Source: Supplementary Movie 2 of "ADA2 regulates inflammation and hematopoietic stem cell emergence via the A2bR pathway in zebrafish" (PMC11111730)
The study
The authors disrupt cecr1b, the zebrafish counterpart of human ADA2 (adenosine deaminase 2), and examine blood and vessel development in the embryos.

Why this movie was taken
It shows a living, anaesthetised Tg(kdrl:GFP) cecr1b-LoF embryo (Cas9 plus two guide RNAs against exon 5, so genetically mosaic); Supplementary Movie 1 is the control. GFP (green) marks endothelial cells. The embryo lies on its side in agarose; the field is a magnified part of the trunk, about three somites long. In this region the paper studies the ventral wall of the dorsal aorta, where the hemogenic endothelium (source of blood stem and progenitor cells) lies, with the posterior cardinal vein also present; nothing is labelled in the frames. Single panel, spinning-disk confocal, 20X. Recording is stated as 30 to 36 h post fertilization, every 5 min, but this file has only 42 frames, so the exact span and interval are unsure. No clock or scale bar.

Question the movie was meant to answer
How do the cells of the hemogenic endothelium behave over time in a cecr1b-deficient embryo?

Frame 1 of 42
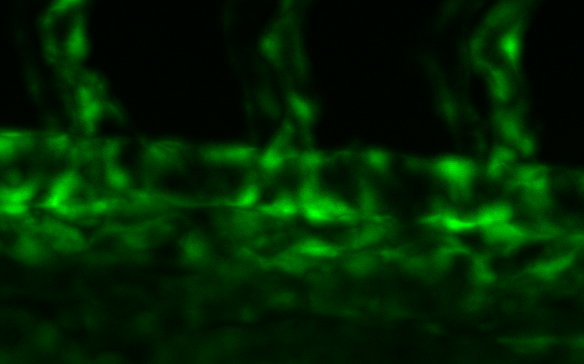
The aorta here is doing two jobs: carrying blood, and preparing some of its floor cells to become blood. kdrl:GFP outlines a patent dorsal aorta as a dark lumen between a thin roof and a floor, with three intersegmental vessels already sprouted from the roof; the fainter strands beside them are probably their partners on the far side. The looser, dimmer network beneath is probably the posterior cardinal vein and its plexus.

In normal zebrafish, hemogenic cells in the aortic floor switch on runx1, bend toward the space between aorta and vein, round up and detach as stem and progenitor cells, while neighbours close the gap. Cecr1b, like human ADA2, should break down extracellular adenosine, which can signal through the A2b receptor and influence both inflammation and hemogenic fate. The movie asks whether floor cells still complete this transition when cecr1b is disrupted, though mosaicism means some cells may keep a working copy.

At the start, arterial architecture has formed despite the disruption. Several floor cells are elongated along the vessel, with thick, GFP-rich bodies joined by thinner stretches. None is clearly rounded and free, so these are candidates for hemogenic cells; kdrl marks all endothelium and cannot identify their fate.

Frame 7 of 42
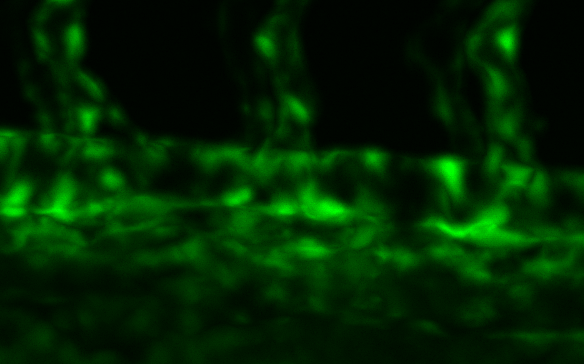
Floor cells are reshaping while staying within the aortic wall; none has left it. Below the rearmost or foremost of the three sprouts (the one beside the brightest floor pair), one cell keeps its middle bowed toward the vein and its ends turned up. The cell against it draws out gradually into a long taper along the vessel, and the two overlap more closely. Bowing away from the lumen fits early endothelial-to-hematopoietic transition, in which actomyosin tension bends the cell in normal embryos, but the bend has not visibly deepened, so this could also be ordinary wall rearrangement under flow.

Farther along the floor, a smaller cell contracts from an angular shape into a compact oval, still touching the wall. Above the bowed pair, a side-wall or roof cell concentrates into a wedge pointing ventrally, though a slight focus shift may sharpen it. The venous plexus remodels more loosely, while the aorta stays open. Cecr1b disruption has therefore not frozen endothelial shape change; whether it blocks release remains open.

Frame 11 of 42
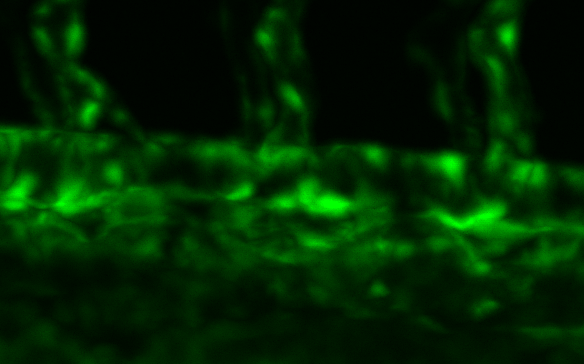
The floor cells are still changing shape without leaving the aorta, and nothing here completes an endothelial-to-hematopoietic transition. The bowed cell and its tapered neighbour stay tightly apposed, and the bend has sharpened only slightly, so local tension remains possible but unproven. The compact oval cell now lies as a low teardrop drawn out along the wall, which weakens the idea that it was rounding up to detach. The adjoining GFP-rich floor group keeps its shoulder toward the lumen.

The clearest steady change is in the wedge-shaped cell at the roof or side wall: it withdraws its ventral point and becomes blunter, probably by retracting a process within the wall.

Beneath the bowed pair, a venous strand that has been there since the start, first as an arch, is pulled into a thin straight line between the aortic floor and a plexus patch that brightens. It is probably a process of a venous endothelial cell changing tension or angle; no cell body can be followed out of the floor along it. Small patches that brighten deeper in the plexus stay in place, so they are probably endothelial cells rather than cells carried by flow.

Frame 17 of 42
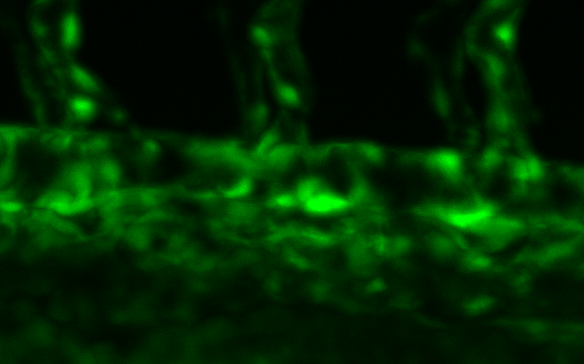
The aortic floor cells keep redistributing their bodies within the wall, and none rounds up and leaves. In the bowed pair, the upturned arm shortens and dims while the GFP gathers into a compact spindle, so the bend is relaxing rather than deepening. This weakens the early endothelial-to-hematopoietic reading, although a cell tilting out of focus could also hide an arm.

The strongest change is beneath the sprout at the opposite end of the field. One floor cell gradually loses its oblique projection and flattens, while its neighbour spreads up the side of the aorta as a taller, dimmer column, approaching a side-wall cell. These cells are probably trading wall coverage. Extension toward the roof is not release, which in normal embryos is directed ventrally. A similar dim spike begins to climb the side wall beside the middle GFP-rich group, so this upward spreading is not confined to one cell.

The strand beneath the bowed pair dims and its upper part becomes hard to follow, but its lower end and venous patch stay put. Nothing travels along it, so it is more likely a fixed venous process than an exiting cell.

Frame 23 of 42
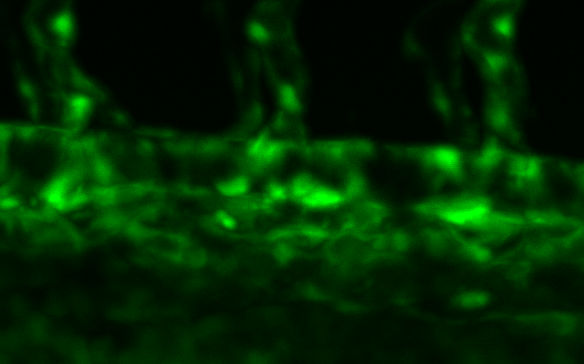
A small GFP-positive body has left the aortic floor, the first release-like event in this embryo. Beneath the middle sprout, the short end of the GFP-rich floor group compacts, then within one frame resolves into two parts. One stays against the group; the other stretches into a spindle angled ventrally, separates, and shortens into a compact oval in the space between aorta and plexus. Continuous tracking makes a cell drifting into focus less likely, and the ventral direction fits endothelial-to-hematopoietic transition.

The speed fits less well. Compaction to separation takes about four frames, roughly 20 to 35 min, with no cup-shaped stage, whereas in other work emerging cells bend and send out protrusions for hours before exit (PMC6105311). Rounding followed by an abrupt split suggests division, which can occur during emergence (PMC6105311), or a cell tearing in two. Small fragments line the gap, and the part left on the wall is itself becoming beaded. These could be remnants of a stretched tether, or the start of breakup; in other work, runx1-deficient cells burst while exiting. Disruption does not prevent every ventral exit, although mosaicism means this cell may be unedited.

The bowed pair remains in the wall, while the tall floor cell at the opposite end gathers GFP toward its base.

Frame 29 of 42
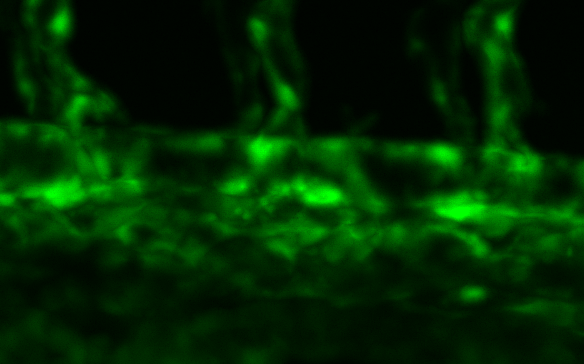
The small body that left the aortic floor breaks apart rather than persisting as a progenitor, and so does the part left behind on the wall. The body stays compact for one more frame, then abruptly resolves into a few specks, each about an eighth to a fifth of its area, which scatter slightly and dim. Over the same frames the retained part crumbles into granules that still lie against the GFP-rich group. Breakup of both halves argues against a mere stretched tether and suggests that the parent cell, or both daughters, died. Apoptosis would do this, as would bursting during exit as described for runx1-deficient cells; nascent stem cells also die by apoptosis after mcm10 loss (PMC10362509). Excess adenosine signalling or inflammation could contribute, but one event in a mosaic embryo, without a death marker, cannot show that.

The surrounding wall holds and keeps rearranging. The side-wall spike beside the middle group lengthens into an oblique band joining floor to roof, and a roof cell at the base of the middle sprout gathers into a compact, GFP-rich body. At the opposite end, the tall floor cell flattens along the floor, reversing its climb. A granular patch in the plexus beneath the band brightens and disperses, its origin untraced. The bowed pair stays attached, and the venous strand beneath it lifts into an arch.

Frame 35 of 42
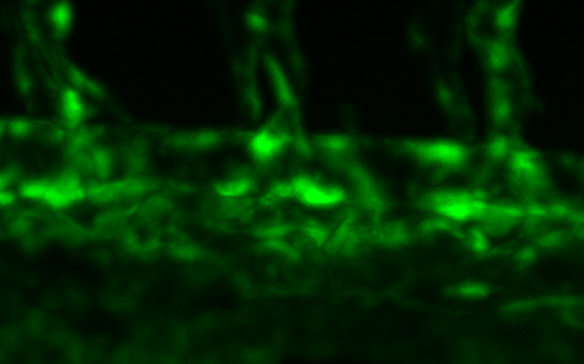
The aortic floor clears the failed exit and its remaining cells bend again. Within the first few frames, the specks left by the broken-up body fade beneath the small floor cell, and no intact cell reappears there, which supports fragmentation over release. Phagocytosis by unlabelled macrophages, washout or simple loss of GFP could each remove them.

The granules of the retained part last longer. They stay packed against the middle GFP-rich group as a short beaded arm that becomes smoother without vanishing. Since the arm lies where the retained part broke up, it probably contains that debris, perhaps being engulfed by a neighbouring endothelial cell, though living margin may be mixed in.

The small floor cell thins into a crescent with its ends raised toward the lumen. Later, the GFP-rich group becomes bean-shaped, its belly bowing toward the vein. Cup-shaped bending toward the sub-aortic space is the accepted sign that emergence has begun (PMC6105311), and actomyosin tension could drive it, but the earlier bowed pair relaxed without exiting, so shape alone does not establish fate.

No second cell leaves. The bowed pair holds its place, and the arch beneath it persists while its venous patch brightens. The oblique side-wall band and the compact roof cell also persist, and the aortic lumen stays open.

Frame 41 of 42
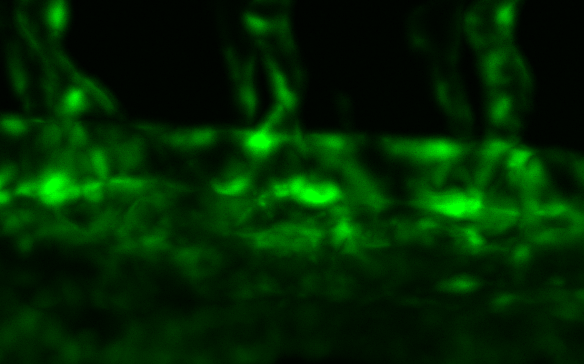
The aortic floor ends the recording still remodelling, with no intact cell released. The main change is beneath the end sprout, opposite the bowed pair: the formerly tall floor cell draws in its long, angular body and, from about the midpoint of this interval, gathers into a rounded, GFP-rich mass. A smaller lobe at its side becomes distinct, still joined to it and the flat neighbour. This could be early rounding toward endothelial-to-hematopoietic transition, but pre-division rounding or overlapping cells would look similar.

The middle GFP-rich group remains ventrally bowed and attached. Its arm turns visibly beaded again and small specks lie beside it, which fits debris still held at the wall, though fresh blebbing would look the same. The crescent cell sharpens, then partly relaxes, so its bending looks reversible.

Side-wall cells near the bowed pair now show dim oblique bands running between roof and floor, like the band beside the middle group. They are probably cells spreading around the vessel's flank rather than crossing its lumen.

Beneath the middle group, a venous-plexus patch brightens with no cell traced into it from the floor. Disruption leaves shape change possible, but the one visible exit failed.

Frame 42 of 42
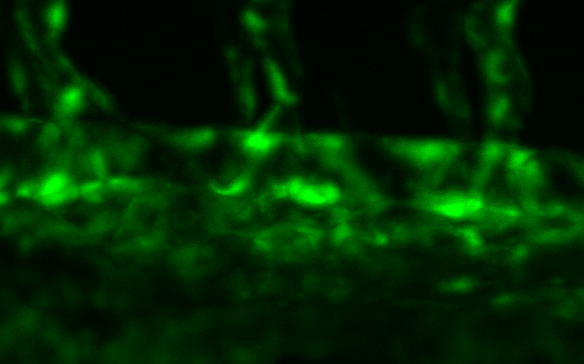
The aortic floor changes little in this last step, and no cell leaves it. The small floor cell curves again into a thin crescent with one end drawn up toward the lumen, just after partly relaxing. Its bending therefore fluctuates rather than advancing steadily, perhaps through pulses of actomyosin tension, though a small focus shift could also sharpen it. The middle GFP-rich group stays bowed and attached; its arm is still beaded, but the specks beside it are less distinct, so continued shedding is not established. The rounded mass beneath the end sprout neither divides nor detaches.

In the venous plexus, the patch beneath the middle group looks more divided and a small bright spot appears nearby. With no track from the floor, that spot cannot be counted as a released progenitor.

The recording ends with an open aorta, mobile floor cells and one exit that fragmented. That is compatible with impaired emergence after cecr1b disruption, but one mosaic embryo cannot establish how often exits fail or why.

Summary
The dorsal aorta must keep its wall intact while, in normal embryos, hemogenic floor cells bow, round up and leave ventrally as blood progenitors. In this cecr1b-disrupted embryo the aorta stays open with its intersegmental vessels, and kdrl:GFP shows floor cells reshaping throughout. Frame 23 falls about 1.8 h after the start at 5 min per frame, or about 3.2 h if the 42 frames span 6 h.

From frames 1 to 11 one floor cell is bowed toward the vein; by 17 it relaxes. At 18–19 the short end of the middle GFP-rich group compacts and splits; by 22 one part lies free beneath the aorta. It breaks into specks at 25, which are gone by 35. The part left on the wall also crumbles (22–26), and its granules stay beside the group to the end. Another floor cell climbs the side wall by 17, flattens by 29 and rounds up by 41. Disturbed adenosine or inflammatory signalling could destabilise exiting cells, but neither is measured here.

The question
Partly. Candidate hemogenic cells remain mobile: they bow, taper, flatten, curve and round within the floor. One body leaves ventrally by frame 22, then fragments and disappears. No intact cell can be followed out of the floor and surviving. In the control movie, by contrast, a body beneath the floor elongates, is separated from the floor by a gap at frame 40 of 48 and is still whole at the end, and a free round cell persists in the venous region from about frame 18; another floor cell sends a long ventral arm toward the vein and withdraws it. The control also has a few small bodies beside its floor, so debris alone is not diagnostic. The comparison is compatible with attempted but failed emergence after cecr1b disruption, rather than static endothelium.

The movies cannot show that losing cecr1b caused this. Hemogenic identity, death and each cell's genotype are unmarked, the embryo is mosaic, and there is one embryo per condition and one clear exit. Cells could also leave outside the focal plane.

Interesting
1. Both halves of the splitting cell fragment (18–26). It could be a division whose daughters die, or a bursting hemogenic cell; a shed piece of cytoplasm is less likely because the retained part breaks up too. I am confident of the fragmentation, not of its cause. Nuclear and runx1 reporters, annexin V and labelled macrophages, compared across several mutants and controls, would separate these.

2. Floor-cell bending is reversible: the bowed cell relaxes by 17, and the small crescent cell fluctuates between 35 and 42. In normal emergence, contraction alternates with stabilisation and oscillates with a period near 40 min (PMC6105311), so stabilisation may be the step that fails here. I am moderately sure of the reversals, because focus shifts could mimic some. Faster three-dimensional imaging of myosin and membrane, with A2b receptor blockade, would test this.

3. Side-wall cells form oblique bands between floor and roof: one rises beside the middle group from about 15, before the nearby cell splits, and reaches the roof by about 26; others appear near the bowed pair late. They may reshape wall coverage rather than repair a loss. My confidence in the bands is good, in their role low. Junction-labelled imaging of the whole aortic circumference would show whether such cells border or replace hemogenic cells.

